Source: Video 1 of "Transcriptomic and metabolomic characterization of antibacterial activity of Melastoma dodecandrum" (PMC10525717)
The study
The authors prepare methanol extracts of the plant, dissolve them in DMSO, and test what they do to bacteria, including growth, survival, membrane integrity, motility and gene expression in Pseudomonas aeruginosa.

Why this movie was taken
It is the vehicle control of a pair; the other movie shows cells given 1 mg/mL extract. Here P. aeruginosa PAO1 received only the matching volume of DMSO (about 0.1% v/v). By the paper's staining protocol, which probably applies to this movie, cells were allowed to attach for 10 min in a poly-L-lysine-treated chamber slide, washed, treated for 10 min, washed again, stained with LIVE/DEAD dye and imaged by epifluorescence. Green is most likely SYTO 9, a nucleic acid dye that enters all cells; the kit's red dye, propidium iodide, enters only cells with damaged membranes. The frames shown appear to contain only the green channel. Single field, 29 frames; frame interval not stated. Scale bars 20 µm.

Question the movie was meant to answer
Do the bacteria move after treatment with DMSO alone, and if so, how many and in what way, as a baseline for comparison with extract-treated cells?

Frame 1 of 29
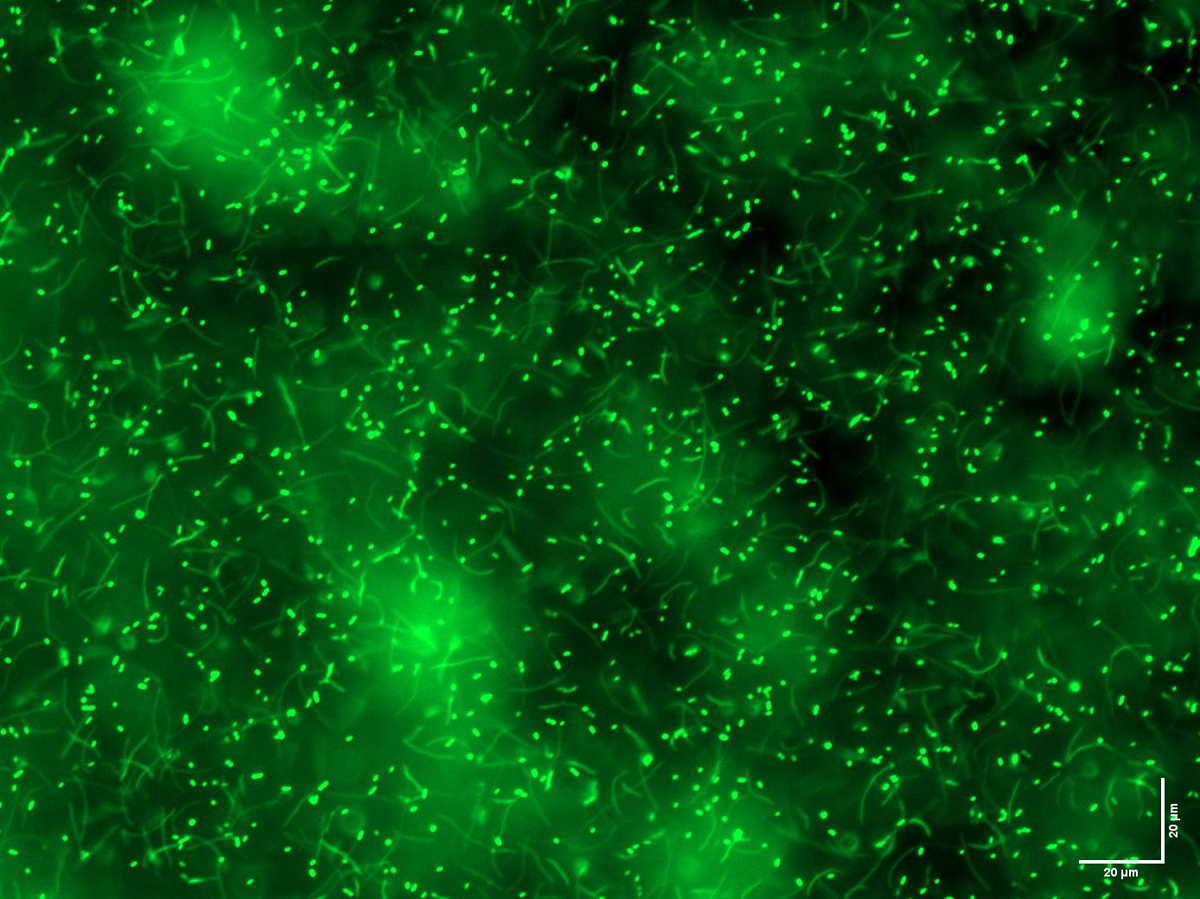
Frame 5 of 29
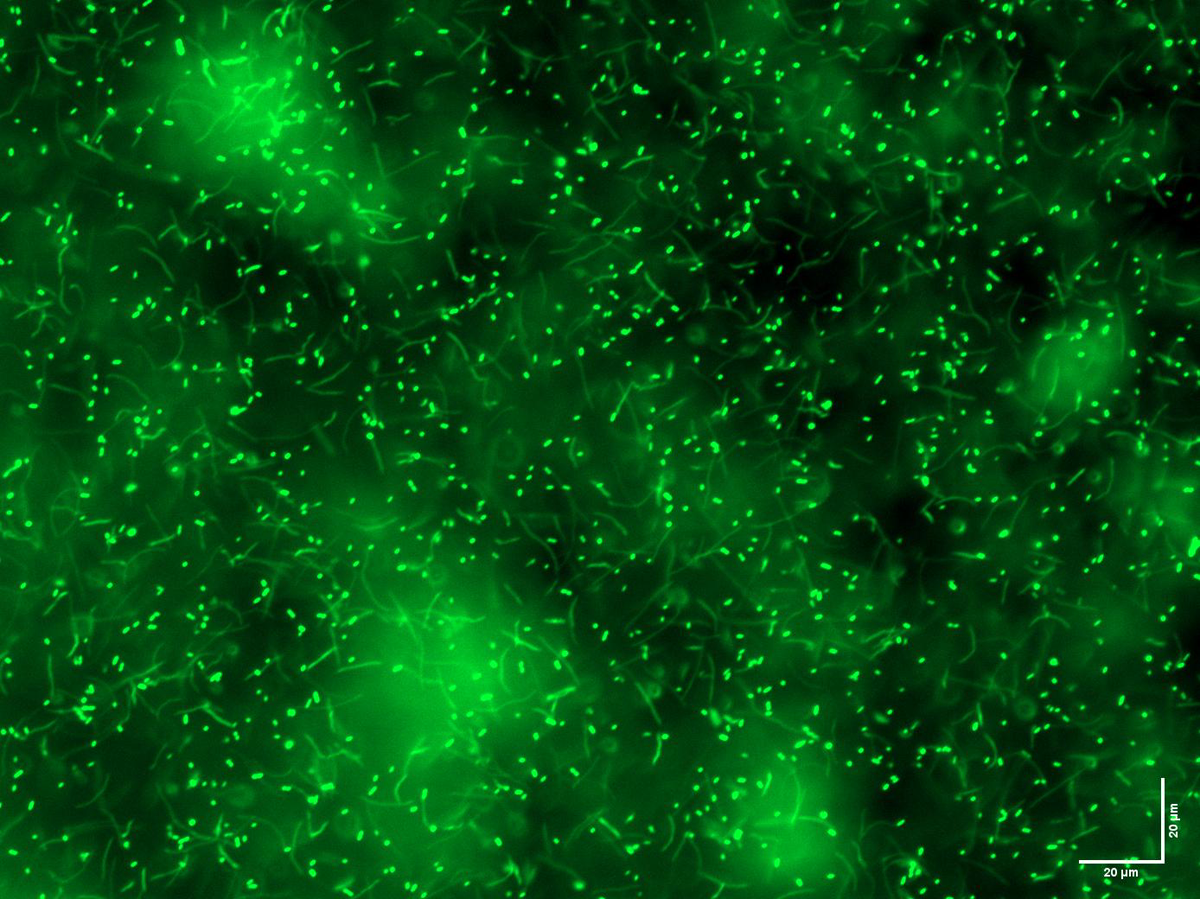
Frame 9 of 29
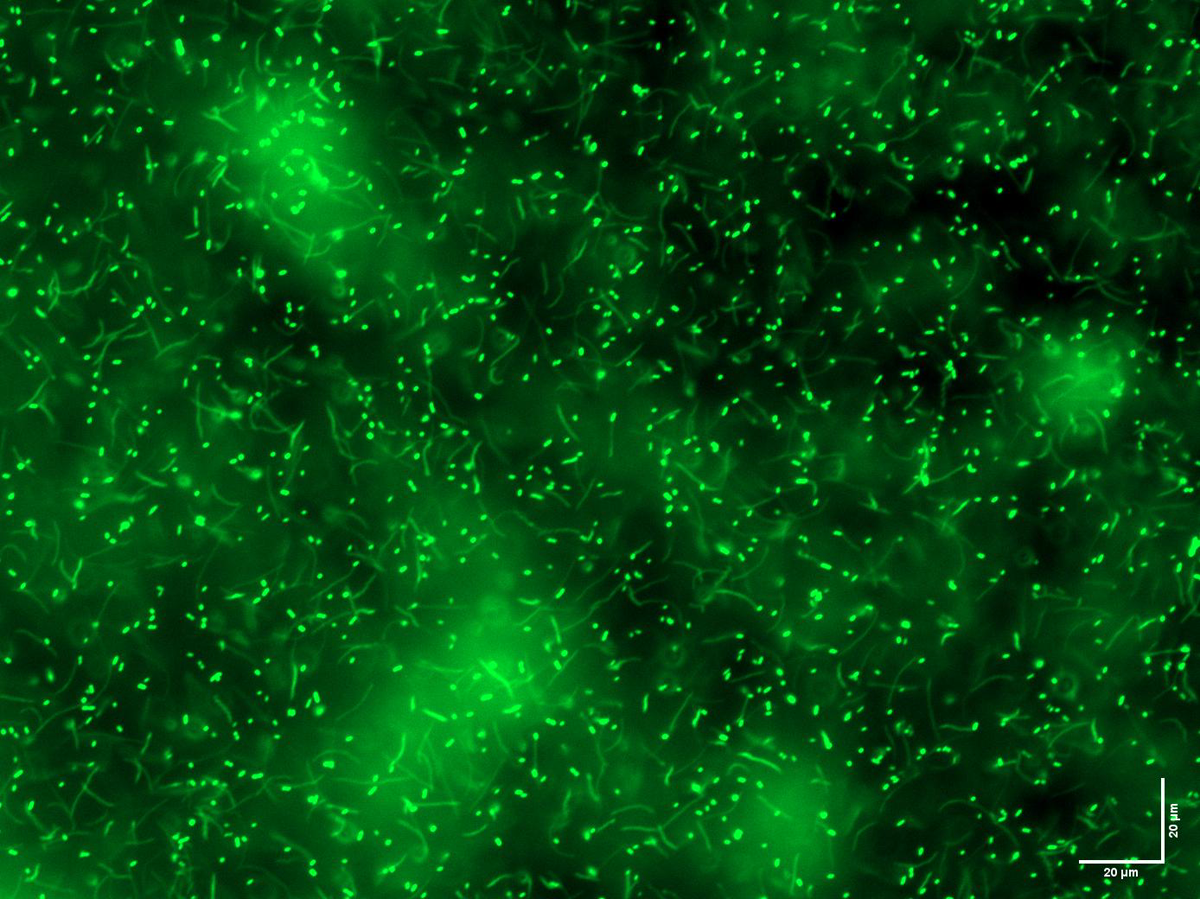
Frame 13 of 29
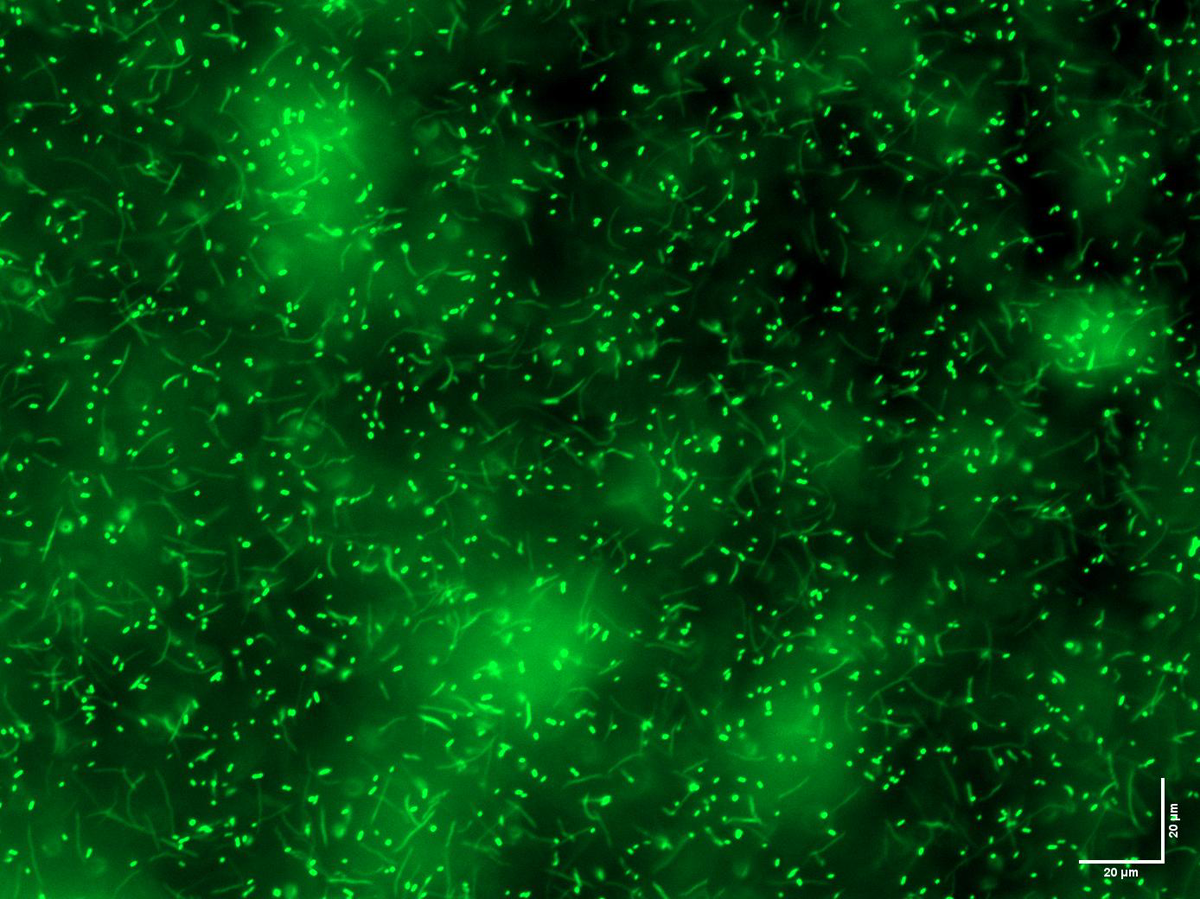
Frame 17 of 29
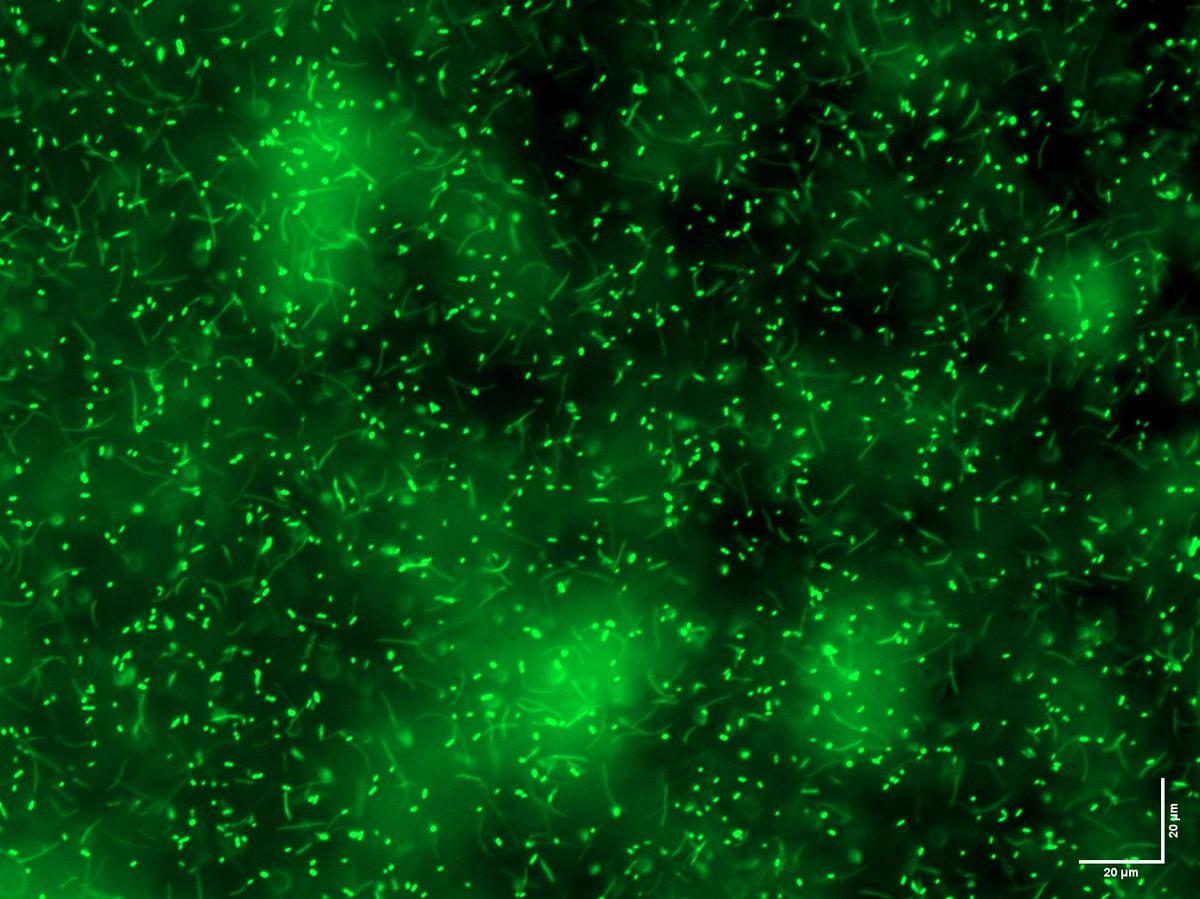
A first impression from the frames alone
The clouds draw together: two lower clouds close much of their separation and swing around each other. Seen: the lower-right cloud travels up and right through most of the movie, while the lower-central one moves mainly right. By eye, their centres go from roughly 85 to 50 µm apart, and the line joining them turns, so the lower-right cloud starts below its neighbour and ends above it. The lower-right cloud also nears the upper-left and right-hand ones, and all four end displaced to the right by different amounts. The notes describe each drift separately, not this net convergence. Known: dense suspensions of oxygen-seeking swimmers can form bioconvection plumes that move and merge. Inference: a rotating, converging flow, or swimmers that gather and redirect the cloud, could bring them together. Passive flow with shear or vertical circulation remains the simpler explanation, and four clouds are a small sample.

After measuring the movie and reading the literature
Two bacterial clouds converge; surrounding haze moves similarly
In one movie, two blurry clouds in a culture of swimming bacteria come closer and turn around each other; the haze around them moves in roughly the same directions, so a shared current is the simplest explanation, though it accounts for at most half of the turning and its cause was not tested.

The tests that would settle the cause (beads, a non-motile strain, depth, a second cloudy movie) do not exist here. What follows rests on one movie and one pair of clouds.

The movie shows Pseudomonas in the solvent control: attached cells, swimmers drawn out as streaks, and broad blurry clouds. The first reader said the two lower clouds draw together and swing round each other. That is correct. Attached cells stay within 0.1 pixel, so the stage did not move. The centres go from 85 to 46 µm apart and the joining line turns about 58 degrees, so the right-hand partner passes from below to above. Eight of nine tracker settings agree. The wider claim is softer. Five of six pairs shorten, but the three largest changes all involve the lower-right cloud, which moves up into the middle. Random directions would bring some pair this much closer 29% of the time, and this pair 8%.

Does this need attraction? I asked whether the haze away from the clouds moves too. With clouds masked, it streams right in the lower centre and upward at lower right, as the two clouds do. At five of five mask sizes, passive markers carried by this haze converge, ending 33 to 56 µm apart. A shared, curved current is therefore the simplest account of the approach, at about 60%.

It has real gaps. The haze predicts the direction of two of four clouds, not the upper-left or right-hand one. It gives only 3 to 30 of the 58 degrees of turning. The lower-right cloud moves about twice as fast as the haze. At the two widest masks the true pairing of clouds to haze ranks second and fourth of 24, not first. Some haze motion is leakage from cloud halos: synthetic movies gave up to a third of the measured value. And the haze may be swimmers, so liquid flow, bioconvection and collective swimming are not separated. Different depths might explain different speeds; that is inference.

The extract movie has no clouds and cannot test this. The source passages I read mention only reduced motility; Figure 2A shows similar clouds in one of three DMSO stills, the lowest dose, without comment. Plumes that migrate and merge are known in B. subtilis, and merging aggregates in Enterobacter. Here nothing merges and the pair does not speed up at close range. The observation stands; a special attraction is not shown.

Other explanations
1. Bioconvection, with plumes that migrate and merge, about 15%; needs depth and oxygen tests that cannot be run. For: motile cells; no clouds with extract; B. subtilis plumes migrate and merge. Against: those are mm-scale patterns in about 500 µm chambers at 1e10 cells/mL, whereas here wells were washed after seeding 2e7 cells. It would also look like co-moving flow.

2. Four clouds wandering independently, about 15%. For: LC-LR p = 0.077 and any-pair p = 0.29; haze predicts only 2 of 4 clouds. Against: LC and LR are persistent (MSD exponents 1.73, 1.70) and follow the haze direction.

3. Active gathering or attraction between clouds, about 8%; needs a non-motile control. For: LR outruns the haze, the rotation is largely unexplained, clouds change shape. Against: UL-LC does not close, LC-LR does not speed up when near (45.9 to 46.3 µm in the last four frames).

4. Uniform drift plus one steady linear shear: about 1%. It explains 10% of step variance and predicts a 72.9 µm end distance.

5. Stage drift, focus, display or tracking artefact, about 1%: attached cells are fixed and trackers agree.

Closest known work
Nearest: PMC12806025 (opened in passages). B. subtilis bioconvection plumes migrate, merge and are born in closed chambers; evaporation flow is named as a likely disturbance in open ones. Same: cell-dense domains of swimmers that move and approach. Differs: species, mm scale, much higher density, measured flow, chemotaxis mutant. What is left as new here: only the organism, the smaller scale and one uncontrolled instance, without merger.

PMC8759663 (opened in passages): Enterobacter cloacae aggregates in soft agar migrate superdiffusively and merge, most speeding up as they near. Differs: mm scale, two days, agar, immotile cores; no speeding up or merger here.

PMC10382557 (opened, word search returned no passage) and PMC2677461 (search hit only): suspended P. aeruginosa aggregates, a possible identity for cloud cores; motion not compared.

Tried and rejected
A first velocity-map script printed nothing and was rewritten. A single linear flow fitted to four clouds failed. In-focus streaks were not consistently enriched in clouds (right-hand 0.091 against 0.055; lower-central about flat; lower-right core 0.050, below its surroundings), so the clouds' identity is not settled. Unmasked maps leak cloud motion. My first leak control used one random seed and one halo width and looked small (0.25 µm/frame); repeats reached 0.74, so I lowered the main explanation from 75% to 60%. With a 30 µm mask the cloud-to-haze correlation was only 0.24 in x and 0.55 in y, against 0.72 and 0.62 at 22 µm. The segment permutation p printed as 0.0 was not used: segments of one cloud are not independent.

